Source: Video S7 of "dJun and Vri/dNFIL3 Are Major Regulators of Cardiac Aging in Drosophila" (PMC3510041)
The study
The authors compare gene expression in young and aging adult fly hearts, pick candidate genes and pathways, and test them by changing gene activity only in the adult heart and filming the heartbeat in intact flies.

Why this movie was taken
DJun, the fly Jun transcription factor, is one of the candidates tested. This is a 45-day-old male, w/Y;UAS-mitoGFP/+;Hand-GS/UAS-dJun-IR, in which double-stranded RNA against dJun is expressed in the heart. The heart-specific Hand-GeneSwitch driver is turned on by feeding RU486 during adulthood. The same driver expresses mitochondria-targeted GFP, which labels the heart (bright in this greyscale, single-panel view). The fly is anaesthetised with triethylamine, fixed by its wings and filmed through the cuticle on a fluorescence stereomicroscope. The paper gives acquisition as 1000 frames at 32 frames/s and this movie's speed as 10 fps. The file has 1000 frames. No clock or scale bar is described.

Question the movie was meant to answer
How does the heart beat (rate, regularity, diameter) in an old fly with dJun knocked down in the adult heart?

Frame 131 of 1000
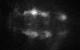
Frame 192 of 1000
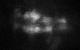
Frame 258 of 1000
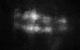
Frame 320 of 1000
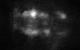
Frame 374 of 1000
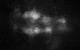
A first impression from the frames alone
Wall landmarks rock along the heart axis, and the direction goes with which end is contracted. Seen: the bright spot and the opposite wall's lump sit slightly toward the fainter stretch in frames 86, 118, 192, 246 and 374, when that stretch is narrowed, and slightly away from it in frames 11, 75, 160 and 320, when it is wider or fully open. The landmark in the fainter stretch does not simply follow (frame 320), so a rigid body shift fits poorly. The displacement is only a pixel or two by eye. Inference: regions contracting at different times tug the wall lengthwise, so axial position might tell the contraction slope from the relaxation slope at equal diameter. The notes describe inward movement of the dim end edge, but not this two-way motion of wall landmarks.

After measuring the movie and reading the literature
Fly heart slides tailward when rear narrows first
In one old fly with dJun knocked down in the heart, the front of the heart tube sat about two pixels closer to the tail in 18 of 20 frames in which the rear part was narrow while the front was still open, with no comparable headward slide in the opposite case.

What could not be tested comes first. No single beat could be followed: beats last about four file frames and only every second frame was available, which also removes most of the frames the first reader cited. Flow, calcium and depth were not imaged, so cause is inferred throughout.

The fly heart is a tube; here left is anterior, the bright main chamber is segments A1/A2 and the faint stretch is more posterior. I tracked wall landmarks in 500 frames. Posterior width plotted against main width gives three branches: a diagonal, one where the posterior is narrow while the main chamber is open, and one where the main chamber is narrow while the posterior is wide.

Seen: at equal main width, the bright spot lies more than 1 px tailward of the diagonal's mean in 18 of 20 posterior-narrow frames, and in 0 of 92 diagonal frames; the opposite lump in 18 of 20 and 2 of 92. The mean shift is 1.6-1.7 px, about 6 um. The faint spot moves 0.4 px and background at most 0.35 px, so this is not a body shift.

The claimed motion the other way mostly fails. With the posterior wide, only 4 of 31 frames (spot) and 1 of 31 (lump) are more than 0.5 px headward. A half-pixel headward difference near full systole is shared by the faint spot.

Nor does axial position separate contraction from relaxation generally: it marks posterior-narrow frames (AUC 0.95) but not posterior-wide ones (0.38). I infer two kinds of contraction, beginning at opposite ends. Both off-diagonal branches change opposite to the diagonal half a beat away, and like types follow each other in 16 of 20 matched close pairs (p=0.009). Against this, posterior-wide frames precede long diastoles four times and follow once, so they could be early relaxation; I keep 0.65.

Of five other movies, S1, S3 and S6 show the same direction, S1 noisily; S2 shows the reverse rule, with 12 of 13 posterior-wide frames tailward; S9 is not testable. Whole-chamber correlation did not replicate the relation. None of these flies carries the dJun knockdown, so nothing ties the motion to dJun.

The paper measures one transverse line; Figures 1, 3, S2 and S5 and Text S1 contain no axial measure. The nearest opened paper, on larval hearts, describes lengthwise shortening with apparent anterior onset. This is a modest adult case of a known kind. Tracking above 100 frames/s in several flies would settle it.

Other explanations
1. Axial position separates contraction from relaxation in general (first reader): about 0.1. B vs m AUC 0.95 (spot) and 0.93 (lump), but R vs m 0.38 and 0.68.
2. R is an early relaxation with the posterior reopening first, and only B is contraction: about 0.3. For: R before long diastole 4 vs 1. Against: opposite width trend to m and it needs two relaxation paths. The B shift stands either way.
3. Rigid motion of body, stage or abdomen: about 0.05 here. Background at most 0.35 px and faint spot 0.4 px against 1.6-1.7 px. It remains likely in S2 and S3, where background moves with the heart.
4. Tilt, focus or brightness redistribution: about 0.2 as main cause. For: in B the spot is dimmer and broader. Against: four peaks on both walls shift together.
5. Exposure blur: under 0.05; does not explain a one-way bias tied to posterior width (inference).
6. dJun effect: not supported; similar shifts in movies without the knockdown, and n is one fly.

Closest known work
Nearest, opened: PMC3003684 (passages), en-face OCT of larval Drosophila hearts. In 13 larvae (about 22% of 60 controls) peristaltic beats were interspersed with periods in which the chamber shortened along its anterior-posterior axis, apparently starting from the anterior; the authors suggest these may be retrograde contractions. Same: lengthwise motion linked to where contraction starts, mixed with ordinary beats. Differs: larva, no landmark tracking in the passages read, anterior rather than posterior onset. What is left as new: landmark displacement in an intact adult at matched diameter, tied to a narrow posterior segment, in one fly with mixed support elsewhere.
PMC3713048 (passages): mosquito hearts alternate anterograde and retrograde runs of seconds; triethylamine, the anaesthetic used here, lowers the anterograde share. No wall displacement in the passages read.
PMC6725498 (Dulcis and Levine 2005): not openable; title from the reference list in a check says innervation initiates retrograde contractions in adult Drosophila.
PMC8623483 and PMC10130661: passages only; no axial displacement returned.
PMC2944847 and PMC6121077: abstracts only; mosquito reversal.

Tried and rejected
Pooled rigid shift from background: rejected in this movie, not in S2 or S3. Repeated or spliced frames: none in the odd frames. Phase of R from lag-2 transitions: ambiguous. Whole-chamber correlation as replication: null in S1, S6, S9 and opposite in sign in S2, S3. First spot-only count in other movies made S2 look agreeing; the two-landmark count shows it disagrees. Raw S7 for even frames: unavailable. Searches for axial tracking of the fly heart: none by title or abstract.

